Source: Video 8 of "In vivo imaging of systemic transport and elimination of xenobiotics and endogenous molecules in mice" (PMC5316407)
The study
The authors use two-photon microscopy in living, anaesthetised mice to follow fluorescent compounds through compartments of the intact liver, kidney and intestine.

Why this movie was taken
It is the kidney recording for dextran, a 10 kDa fluorescein-labelled sugar polymer (30 mg/kg) given by tail vein injection. The mouse is an mT/mG reporter, with red fluorescent protein (tdTomato) on all cell membranes. Dextran is in the green channel and may look yellow where bright or over red. Blue is probably Hoechst in nuclei; the caption does not say. Single panel, imaged at the level of the convoluted tubules; the paper describes glomerular capillaries, Bowman's space and tubules in such fields. Printed clock 0.00 to 110.73 min; scale bar 50 µm.

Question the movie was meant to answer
In which kidney compartments does injected dextran appear, when, and how does its signal change over time?

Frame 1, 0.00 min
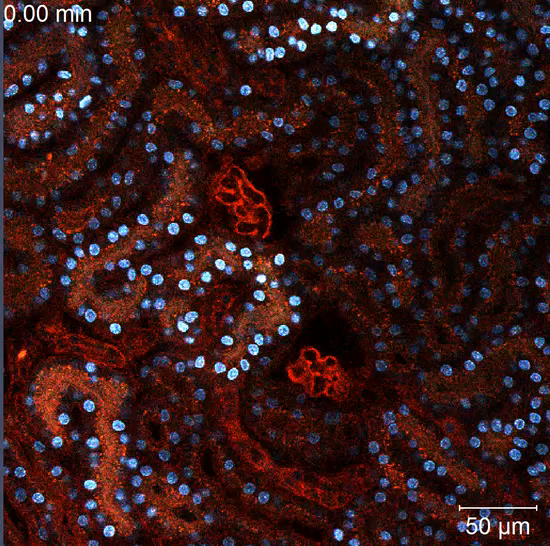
The kidney cortex here is a filter joined to a recovery system, and the dextran has not yet visibly reached it. Two glomeruli lie among the convoluted tubules, their capillary loops outlined by membrane tdTomato. The dark gap beside each tuft is Bowman's space, which collects filtrate and passes it to the proximal tubule. Blood pressure normally drives water and small solutes through fenestrated endothelium, basement membrane and podocyte slits, while most albumin stays in the plasma. A 10 kDa dextran should cross readily; it is not secreted to any great extent, so it should reach the tubule lumen mainly by filtration. Proximal cells can then take some up by endocytosis, while water reabsorption concentrates what stays in the lumen.

For now, capillary interiors, Bowman's spaces and open lumens are all dark, with no distinct dextran signal, so this serves as the baseline. The grainy glow in many tubule walls is already present and is therefore probably autofluorescence plus tdTomato, not endocytosed dextran. Some segments have smoother, stronger membrane signal and may be distal tubules or collecting ducts, though no segment marker confirms this. The order in which plasma, Bowman's space, lumens and epithelium light up will test the route.

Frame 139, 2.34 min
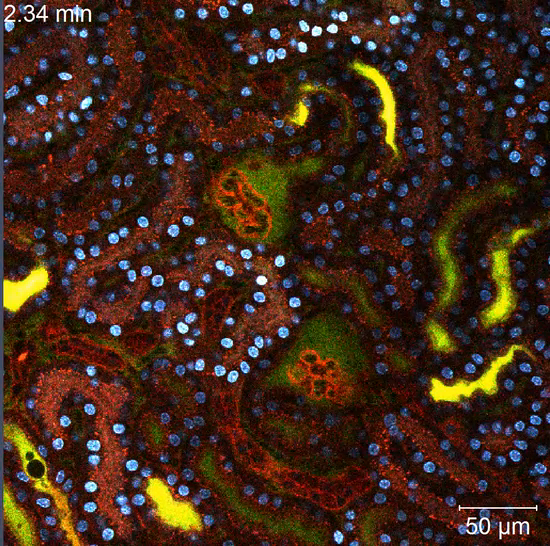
The kidney receives dextran in its blood, filters it and starts to concentrate it along the nephron. At 0.33 min dextran fills the glomerular capillary loops and thin vessels between tubules, probably peritubular capillaries, while both Bowman's spaces are still almost dark. By 0.42 min it has crossed into both spaces, the upper one draining through what is probably its urinary pole, so plasma leads filtrate by about five seconds.

Lumens then fill in turn. Several carry dilute dextran by 0.5 min and stay dim, while others become far brighter than Bowman's space by 2.34 min. The fainter of the two intermediate lumens fills from its upper arm toward its lower end between 0.6 and 0.8 min, and its brighter neighbour then fills from its own lower end upward until about 1.4 min. They are probably successive stretches of one tubule that bends out of plane. Water reabsorption around a poorly reabsorbed polymer best explains the gain; in other kidneys 10 kDa dextran is faint in proximal and intense in distal lumens [PMC8988037]. Saturation prevents a concentration estimate.

Bowman's spaces peak by about 0.8 min and are already fading. A late-filling lumen, dilute since 0.5 min, receives concentrated fluid only from about 2.1 min, together with a round body about 10 µm wide. The body excludes dextran and shows no nuclear or membrane label. No epithelial uptake is clear yet.

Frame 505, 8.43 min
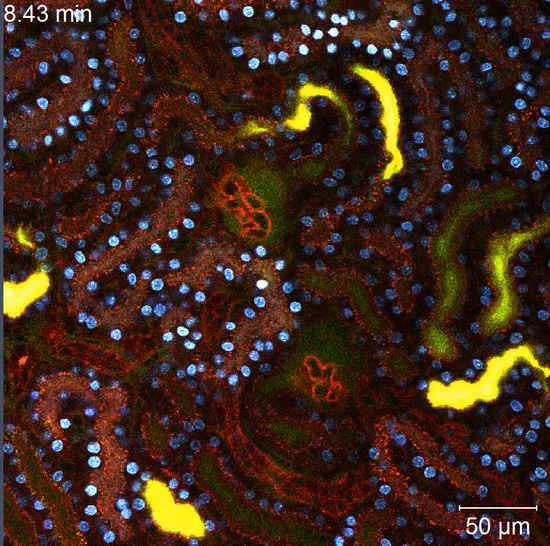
Dextran is leaving the filtrate while staying concentrated downstream, probably because filtration is depleting the plasma supply. Both Bowman's spaces lose about two-fifths or more of their signal over these six minutes, and the tubule stub beside the upper one fades too. Focus drift slightly changes the tuft sections, but general signal loss is unlikely because many downstream lumens remain saturated. Several of these fill further along their length or widen, showing that dextran-laden fluid is still arriving or being held there; saturation could hide early decline. The two intermediate lumens fade modestly and look broader.

The late-filling tubule carries a short-lived slug. The dark body creeps downstream at well under 1 µm/s, far slower than dextran's first advance along the fainter intermediate lumen, while concentrated fluid saturates the lumen around and behind it. The body leaves the field soon after 3.4 min with the lumen still saturated; this lumen and the one in the adjacent corner of the field then fall together to their earlier dim level by about 4.5 min. A partial plug that held up and concentrated the filtrate, followed by fresh dilute fluid, would explain this order, although no obstruction is seen directly. Late, bright filling therefore need not mark a distal segment.

Epithelial uptake remains unproven, since wall granules predate dextran.

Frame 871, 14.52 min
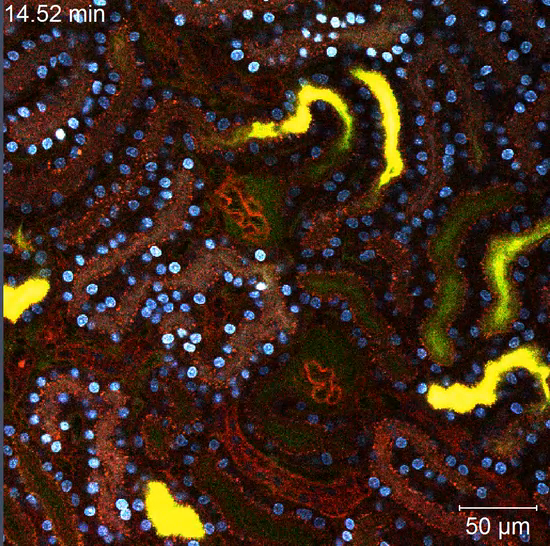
Filtration continues from a shrinking plasma pool, while downstream segments still hold concentrated dextran. Both Bowman's spaces dim slowly but are not empty, so capillary plasma probably still supplies some tracer. Yet the brightest lumens stay saturated for the whole six minutes. Cortical tubular transit in rodents usually takes only minutes, so this is probably not just the first bolus: water reabsorption can keep concentrating weak incoming filtrate. Slow or stalled flow remains possible, and saturation could hide a decline.

The brighter intermediate lumen changes in opposite ways along its length. Its lower end, which dextran reached first, keeps fading, as expected where weaker filtrate arrives, while its upper part brightens, mainly between about 10 and 12 min. Further water reabsorption along the way would produce that contrast, but a small depth step near 12 min contributes. The fainter lumen loses only a little.

In the tubule above the upper glomerulus, dextran signal joins separate patches into one continuous lumen and extends along the far arm. This may reflect filling, but nuclei and capillary loops also change section, so focal drift probably brings more lumen into view. The same caution applies to the lengthening I earlier read as delivery. Dextran still shows no convincing build-up in the epithelium.

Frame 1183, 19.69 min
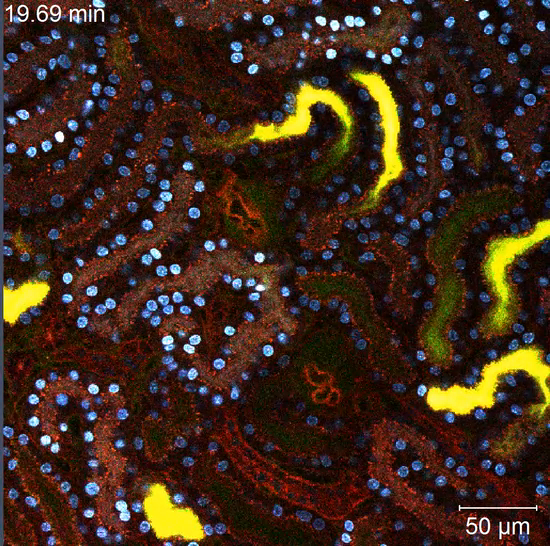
Adjacent stretches of tubule now hold dextran in opposite trends, as expected if fresh filtrate is weakening while fluid further along still becomes concentrated or is retained. Both Bowman's spaces dim further, and the upper arm of the fainter intermediate lumen declines with them, so it probably sits early in a nephron and tracks current filtration. Its brighter neighbour, already brighter in its upper part since about 12 min, gains again mainly after 17 min and nears saturation there, with the gain spreading back toward the lower end that filled first. A plasma rise or a general increase in detection would not split adjacent lumens this way. Water reabsorption from slow-moving fluid is the likeliest cause, since richer fluid arriving from upstream should raise the first-filled end first; a small focus shift may contribute.

The other bright lumens remain saturated, hiding any loss or gain. The tail of the long curved lumen comes and goes, so its extension is not secure evidence of flow. Dextran still shows no convincing accumulation in the epithelium.

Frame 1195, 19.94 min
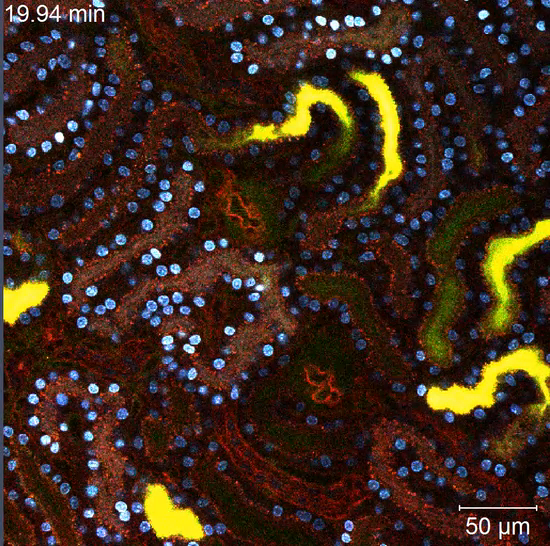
The kidney's handling of dextran does not measurably change in these 15 seconds. The tissue briefly shifts in depth at 19.77 min and then returns, probably through breathing or a vessel-driven movement. Both glomeruli show more capillary loops during the shift, and nuclei across the cortex change together, so this is not capillary dilation.

The excursion tests earlier readings. The lumen above the upper glomerulus shortens and breaks up, then regains its length within seconds, so its apparent filling was largely a matter of depth. The brighter intermediate lumen also varies in how much of it nears saturation, so part of its recent rise may be positional; yet it stays well above its dim neighbour at every depth, so their difference in dextran content holds.

Bright granules appear in one tubule wall only during the shift. They are probably lysosomes or autofluorescent deposits at another depth, not a sudden burst of dextran uptake.

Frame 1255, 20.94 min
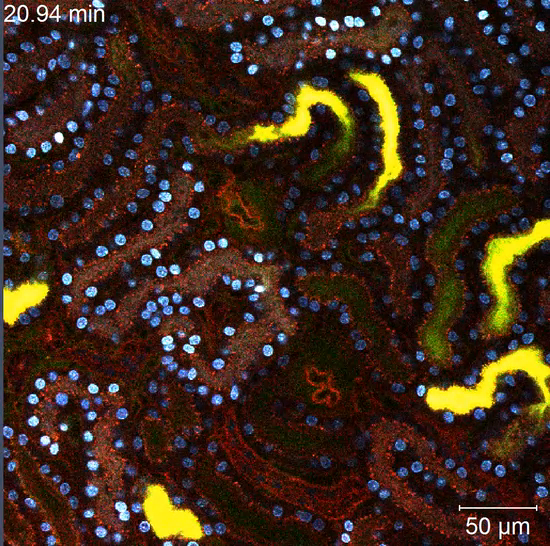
Dextran handling does not measurably change over this minute. The glomerular tufts and nuclei stay in nearly the same section, so the stability is easier to trust than before. Both Bowman's spaces keep a faint signal, which fits a low plasma supply falling too slowly to register in one minute. The fainter intermediate lumen stays dim along both visible stretches, while its brighter neighbour remains near saturation along its upper part, varying only slightly from moment to moment. That persistence after the depth shift supports a real difference in luminal dextran between the two.

No lumen empties as the late-filling tubule did between 3.34 and 4.34 min, so no concentrated slug is seen passing through. Steady throughput with water reabsorption and nearly stagnant fluid would look the same here, especially in saturated lumens. The granules along tubule walls do not brighten, so dextran uptake by the epithelium remains unproven.

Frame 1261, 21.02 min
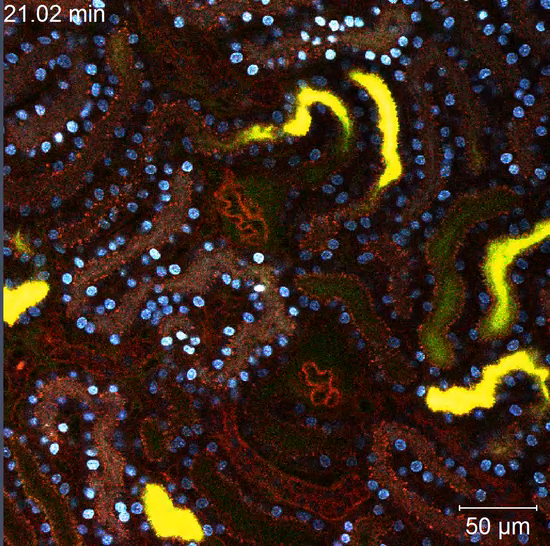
The kidney tissue moves in depth within about five seconds, and dextran handling itself does not visibly change. Both glomeruli show more capillary loops and nuclei across the cortex swap in and out together, so this is a new section through the same tufts, not capillary dilation or recruitment. It resembles the brief shift at 19.77 min, and breathing, vessel-driven movement or slow settling of the tissue could each cause it.

The lumen above the upper glomerulus again loses its far arm, and a small dextran-bearing streak appears beside the saturated lumen next to the left-hand tubules. Both are probably coiled tubule leaving or entering the plane, not emptying or fresh delivery. The fainter intermediate lumen stays dim and its neighbour bright, so that contrast survives another depth. The newly exposed glomerular loops hold no distinct dextran, which is compatible with a depleted plasma pool, although a low level could go undetected.

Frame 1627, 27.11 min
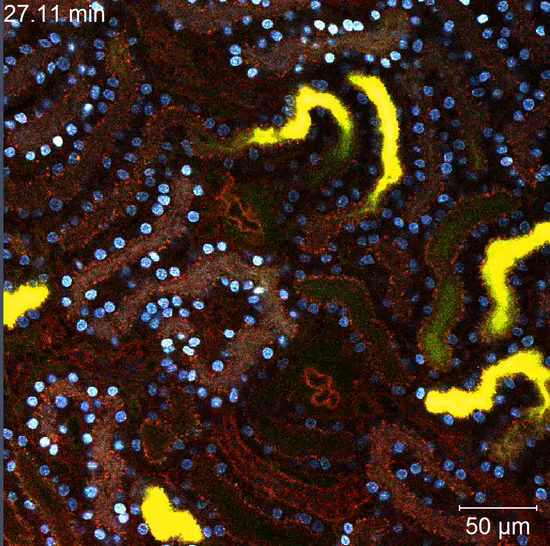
Dextran input to the nephrons keeps falling while one downstream lumen goes on concentrating or retaining it. Both Bowman's spaces fade a little further, and the fainter intermediate lumen slowly dims with them, most clearly in its upper arm. Its lower end stays brighter throughout. Because dextran first advanced along this tubule from the upper arm to the lower end, the gradient probably follows the flow: water reabsorption concentrates dextran on the way, or older, richer filtrate lies ahead of newer, weaker filtrate. Tubule depth could add to it.

The brighter neighbour gains gradually, with near-saturation spreading toward its lower end. That end filled first, so the concentrated zone is extending upstream, which fits slowing flow better than delivery of richer filtrate. Slow drift in depth contributes: the tuft sections and nuclei change, the small left-hand streak fades, and a hazy patch of tubule appears below the lower right saturated lumen. The other bright lumens remain saturated, and wall granules show no clear gain, so epithelial uptake is still unproven.

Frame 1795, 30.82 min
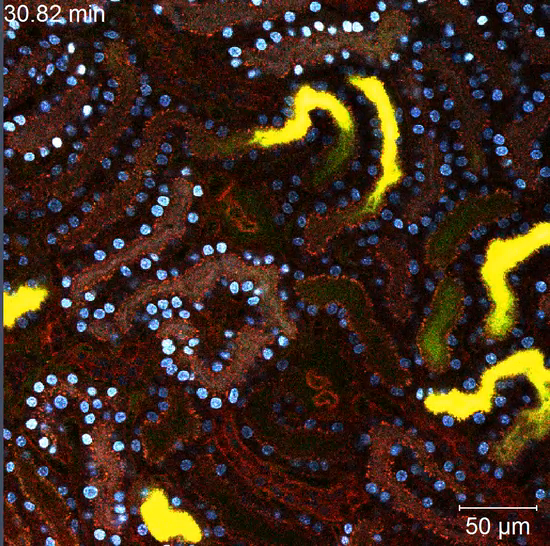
Dextran handling is close to steady over these four minutes: both Bowman's spaces keep a weak signal with little further fall, so plasma supply is probably low and declining too slowly to resolve. The saturated lumens do not empty, and the brighter intermediate lumen stays near saturation along most of its length.

Most visible change comes from slow drift in depth, since the capillary loops of both tufts shrink to smaller sections while nuclei swap across the cortex. The hazy tubule below the lower right saturated lumen now joins it, so it is probably a continuation of the same tubule rather than newly filled.

The same drift separates the fainter intermediate lumen into two stretches, probably because the tubule bends out of plane between them. The lower stretch remains brighter now that both are clearly bounded by epithelium, which makes a real dextran difference more likely. Since dextran first arrived through the upper stretch, the lower one probably holds fluid from which more water has been removed, or older and richer filtrate. Wall granules show no consistent gain, so uptake is still not demonstrated.

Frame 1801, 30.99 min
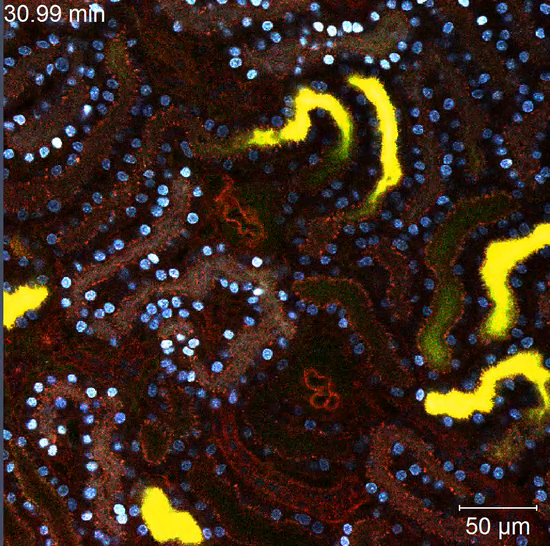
The kidney tissue moves in depth within about 10 seconds, and dextran handling itself does not measurably change. Both tufts expose more capillary loops while nuclei swap across the cortex, and the small streak near the left-hand saturated lumen, last seen after the 21.02 min shift, returns. The tissue has therefore probably moved back toward that earlier plane, reversing the slow drift. The cause of the movement remains unknown.

This section shows the two stretches of the fainter intermediate lumen as one continuous tubule, supporting the bend I inferred. Its lower part still holds more dextran than its upper arm, so the gradient probably lies along a single tubule, fitting water reabsorption or older, richer filtrate ahead of weaker filtrate. The hazy continuation of the lower right saturated lumen shrinks and largely separates, and the far arm above the upper glomerulus shortens; both are probably leaving the plane, not emptying. Bowman's spaces remain faint, and the saturated lumens stay full.

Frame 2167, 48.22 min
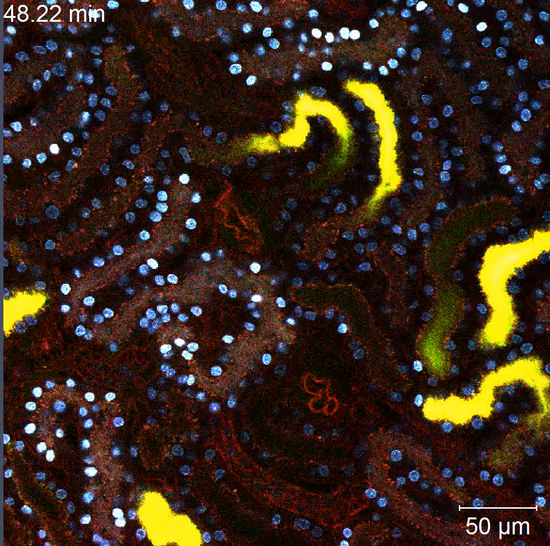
Fresh dextran input keeps falling, yet downstream fluid is still becoming more concentrated. Both Bowman's spaces and the tubule stretch beside the lower glomerulus fade toward background, consistent with a nearly depleted plasma pool.

The fainter intermediate lumen now shows both trends within one tubule: its upper arm dims, while its lower end gradually brightens from about 38 min. Older, richer filtrate simply moving ahead of weaker fluid should not raise the lower end, so this favours water reabsorption from slow-moving or retained fluid. Its neighbour follows the same course, with saturation reaching its visible lower end.

The tissue shifts slightly and some nuclei and upper-tuft loops change section, so depth may contribute, but the lower tuft stays similar and the opposing changes persist over several minutes. The other bright lumens remain saturated, with no visible clearance. Wall granules do not brighten, so epithelial uptake of dextran remains unproven.

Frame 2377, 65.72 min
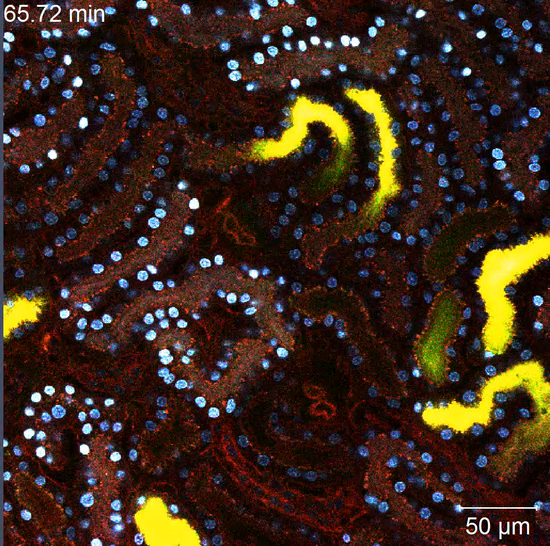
Dextran input is now close to the detection limit, while concentrated fluid remains downstream and clears little, if at all. Both Bowman's spaces sit near background, and the fainter intermediate lumen's upper arm stays very dim. Its lower stretch still holds clearly more dextran, now spread more evenly along its length. Early on, the tissue shifts so that epithelium separates the two stretches again, so this evening-out may partly reflect depth, and the rise I saw from about 38 min does not clearly continue.

The large lumens remain mostly saturated, but the lower end of the brighter neighbour, the distal arm of the lower right lumen and the lower curved lumen now show unsaturated patches. That could be the first dilution or washout, or just the tubule edge leaving focus.

Granules bordering the lumens look more distinct, between lumen and nuclei, where proximal cells keep endosomes and lysosomes. Dextran uptake is possible, but dextran-poor tubules show similar granules, so depth or autofluorescence could explain them.

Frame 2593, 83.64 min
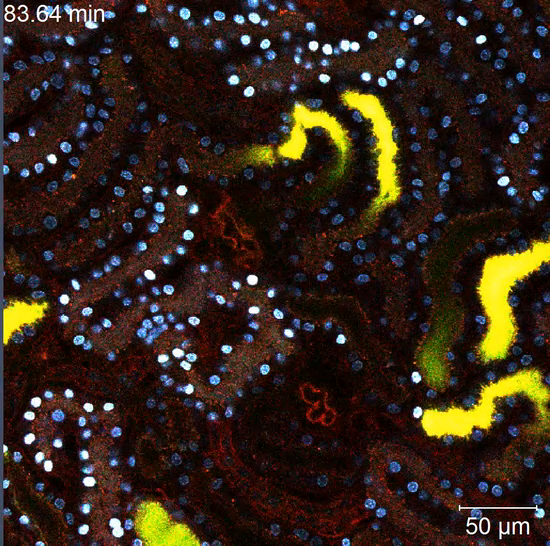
Dextran is beginning to leave even a long-saturated downstream lumen, so loss there now exceeds supply. The broad lumen at the lower edge, beyond the lower-left tubules, starts to lose saturation by about 78 min and has dimmed across its width by 83.64 min. Depth does not explain this: at about 69 min, in a closely matching section of the same nuclei, the lumen was still fully saturated. Weaker fluid gradually replacing or diluting its contents is the likeliest cause, unlike the abrupt slug seen earlier.

The fainter intermediate lumen also loses dextran from its lower stretch, so its earlier concentrating phase has ended. Epithelium no longer separates its two stretches, again suggesting one tubule. Its neighbour and most other bright lumens remain saturated, so clearance is uneven between tubules.

Bowman's spaces stay near background. Wall granules look less distinct as the section changes, but their dextran-channel signal does not fall relative to tdTomato, so this neither supports nor excludes uptake.

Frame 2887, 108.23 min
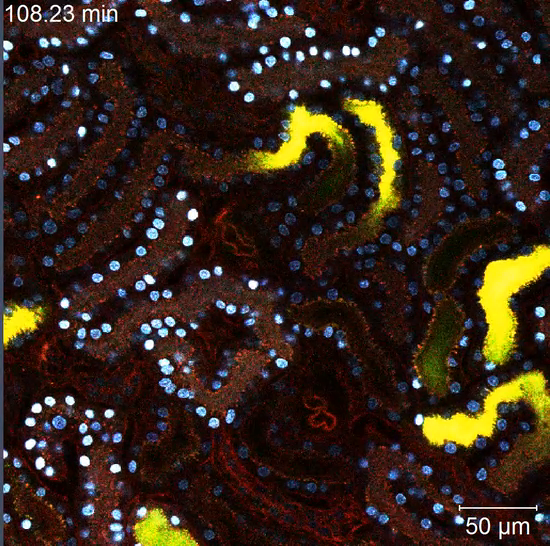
Dextran keeps leaving early tubule fluid and now leaves some concentrated stretches too, while most large lumens still hold it. The lower stretch of the fainter intermediate lumen dims steadily, as expected if near-dextran-free filtrate is replacing older fluid. The far arm of the lumen above the upper glomerulus also fades to near background by about 100 min, while its saturated body persists.

The broad lumen at the lower edge falls to about half its former signal near 100 min, then rises gradually over the next eight minutes. At about 97 and 108 min its bordering nuclei also appeared in earlier sections where it was saturated, so these swings are too large and slow to be mainly depth. Its fluid was probably diluted, then either replaced by more concentrated fluid or concentrated again as flow slowed.

Granules along the luminal side of the two tubules that carried early filtrate, the fainter intermediate lumen and the one beside the lower glomerulus, gain dextran-channel signal, while granules in tubules that never showed luminal dextran hardly change. The neighbouring lumens are darkening, so spill-over is not the cause. This fits modest endolysosomal uptake, as seen with 10 kDa dextran in other proximal tubules [PMC8988037], although depth and tubule-specific autofluorescence remain possible.

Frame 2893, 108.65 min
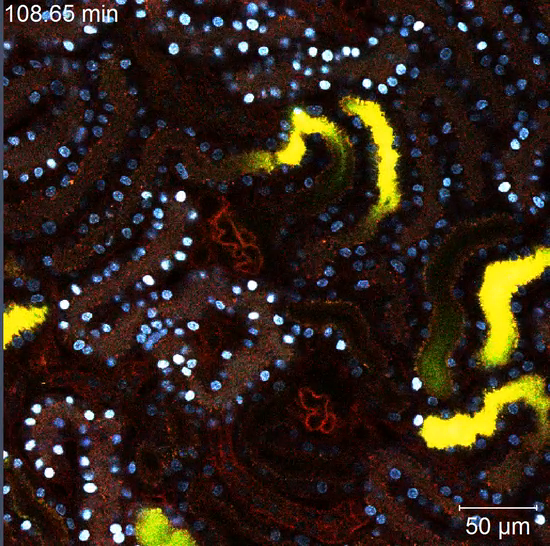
The kidney tissue moves in depth within this 25-second interval, and dextran handling itself does not measurably change. Both tufts expose more capillary loops while nuclei swap across the cortex, as in the shifts near 21 and 31 min. The faint streak near the left-hand saturated lumen returns, and the hazy continuation of the lower right lumen largely disappears, so the tissue has probably returned close to that earlier plane.

The new section again joins the two stretches of the fainter intermediate lumen, with more dextran still in its lower end. The granules along that lumen become less distinct at once, so part of their sharpening by 108.23 min was a depth effect. Even so, granules there and beside the lower glomerulus hold roughly half again as much dextran-channel signal as in the similar planes near 21 min, whereas granules in tubules without luminal dextran do not, so slow uptake becomes more plausible. The broad lumen at the lower edge dims only slightly with the shift, far less than its earlier fall and recovery, which were therefore largely real. Bowman's spaces and the newly exposed glomerular loops show no distinct dextran, while the large lumens stay mostly saturated.

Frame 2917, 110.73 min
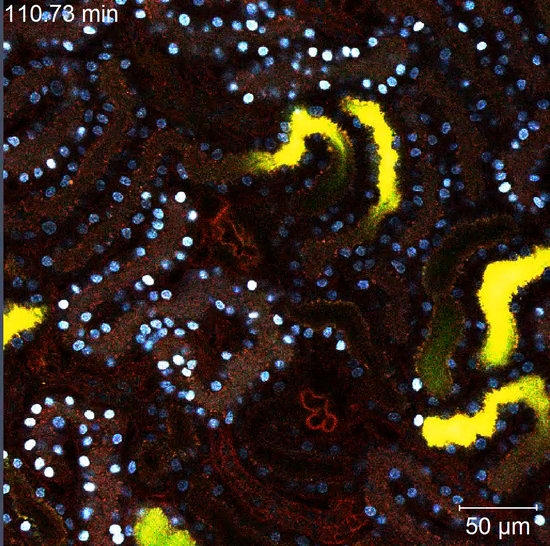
Dextran handling does not measurably change in these last two minutes, and the kidney ends with its filtration spaces nearly free of tracer while most large lumens still hold it. The tissue drifts slowly back in depth: the upper tuft shows fewer distinct loops, the hazy continuation of the lower right lumen returns, and epithelium again begins to pinch the fainter intermediate lumen in two. Saturation therefore probably spreads along the lumen above the upper glomerulus because more of it enters the plane, not because dextran arrives. The fainter lumen's lower end looks slightly dimmer, but depth could explain that.

Over the whole movie, dextran passes from capillary plasma into Bowman's space and then along the tubules, is probably concentrated by water reabsorption, and is finally lost from early tubule fluid as supply falls. Persistent saturation could reflect continued concentration or nearly stagnant fluid, and it hides slow clearance. Late on, granules in tubules that carried early filtrate show more dextran-channel signal than before, unlike those of dextran-free tubules, which suggests modest uptake without proving it.

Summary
The kidney cortex filters plasma through glomerular capillaries into Bowman's space and passes the filtrate to tubules, which recover most of the water. Dextran filled glomerular loops and probable peritubular capillaries at 0.33 min, crossed into both Bowman's spaces by 0.42 min, and by 2.34 min made some tubule lumens far brighter than Bowman's space. Water reabsorption around a poorly reabsorbed polymer is the likeliest cause. One tubule carried dilute dextran from 0.5 min, then a concentrated slug with a dark body from about 2.1 min, and returned to dim by about 4.5 min.

Bowman's spaces lost half their peak signal by about 8 to 9 min and were near background by 65.72 min. The upper arm of a faint lumen declined with them; its lower stretch brightened between about 38 and 48 min before fading. Its neighbour, probably the next stretch of the same tubule, brightened in its upper part from about 10 to 12 min and became saturated progressively back toward the end that filled first. Most large lumens were still saturated at 110.73 min, but one at the lower edge dimmed to about half near 100 min and partly recovered. Repeated depth shifts make small changes in lumen length or brightness unreliable.

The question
The movie answers this largely. Dextran appears in capillary plasma at 0.33 min, in Bowman's space by 0.42 min, then in successive tubule lumens, many very bright by 2.34 min. Bowman's spaces are weakly labelled at 19.69 min and near background from 65.72 min. Early-type lumens follow them down, whereas most bright lumens hold dextran to the end. The authors' other kidney dextran movie shows vessels before lumens too, and there most lumens empty by about 20 min while a few stay bright past 38 min. This supports filtration followed by probable concentration in the tubule.

Saturation hides concentrations and slow clearance, and there are no segment markers. Epithelial uptake is suggested late by granules but not proven. Elimination into urine lies outside the field.

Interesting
1. The two adjacent lumens diverge although the filling order suggests that one feeds the other, and the saturated zone spreads upstream. Falling flow, with longer time for water reabsorption, would explain both; I am confident of the difference, which survives depth shifts, but not of its cause. Segment markers, z-stacks, unsaturated imaging and a second injected tracer to time transit would test this.

2. A body about 10 µm wide creeps down the late-filling lumen at well under 1 µm/s, without nuclear or membrane label, and leaves the field soon after 3.4 min, before the lumen clears. It could be debris, a droplet or a partial plug that held up filtrate; the missing label argues against an intact shed cell. Faster imaging with membrane, lipid and viability dyes could identify it.

3. Granules on the luminal side of two tubules that carried early filtrate gain roughly half again in dextran-channel signal between about 21 and 109 min in similar planes, while granules of dextran-free tubules stay flat. Endolysosomal uptake is plausible, with moderate to low confidence, because similar granules predate dextran and section still matters. Spectral or lifetime imaging against uninjected controls, lysosomal labelling and megalin-deficient mice would test uptake and its route, although fluid-phase endocytosis might persist without megalin.

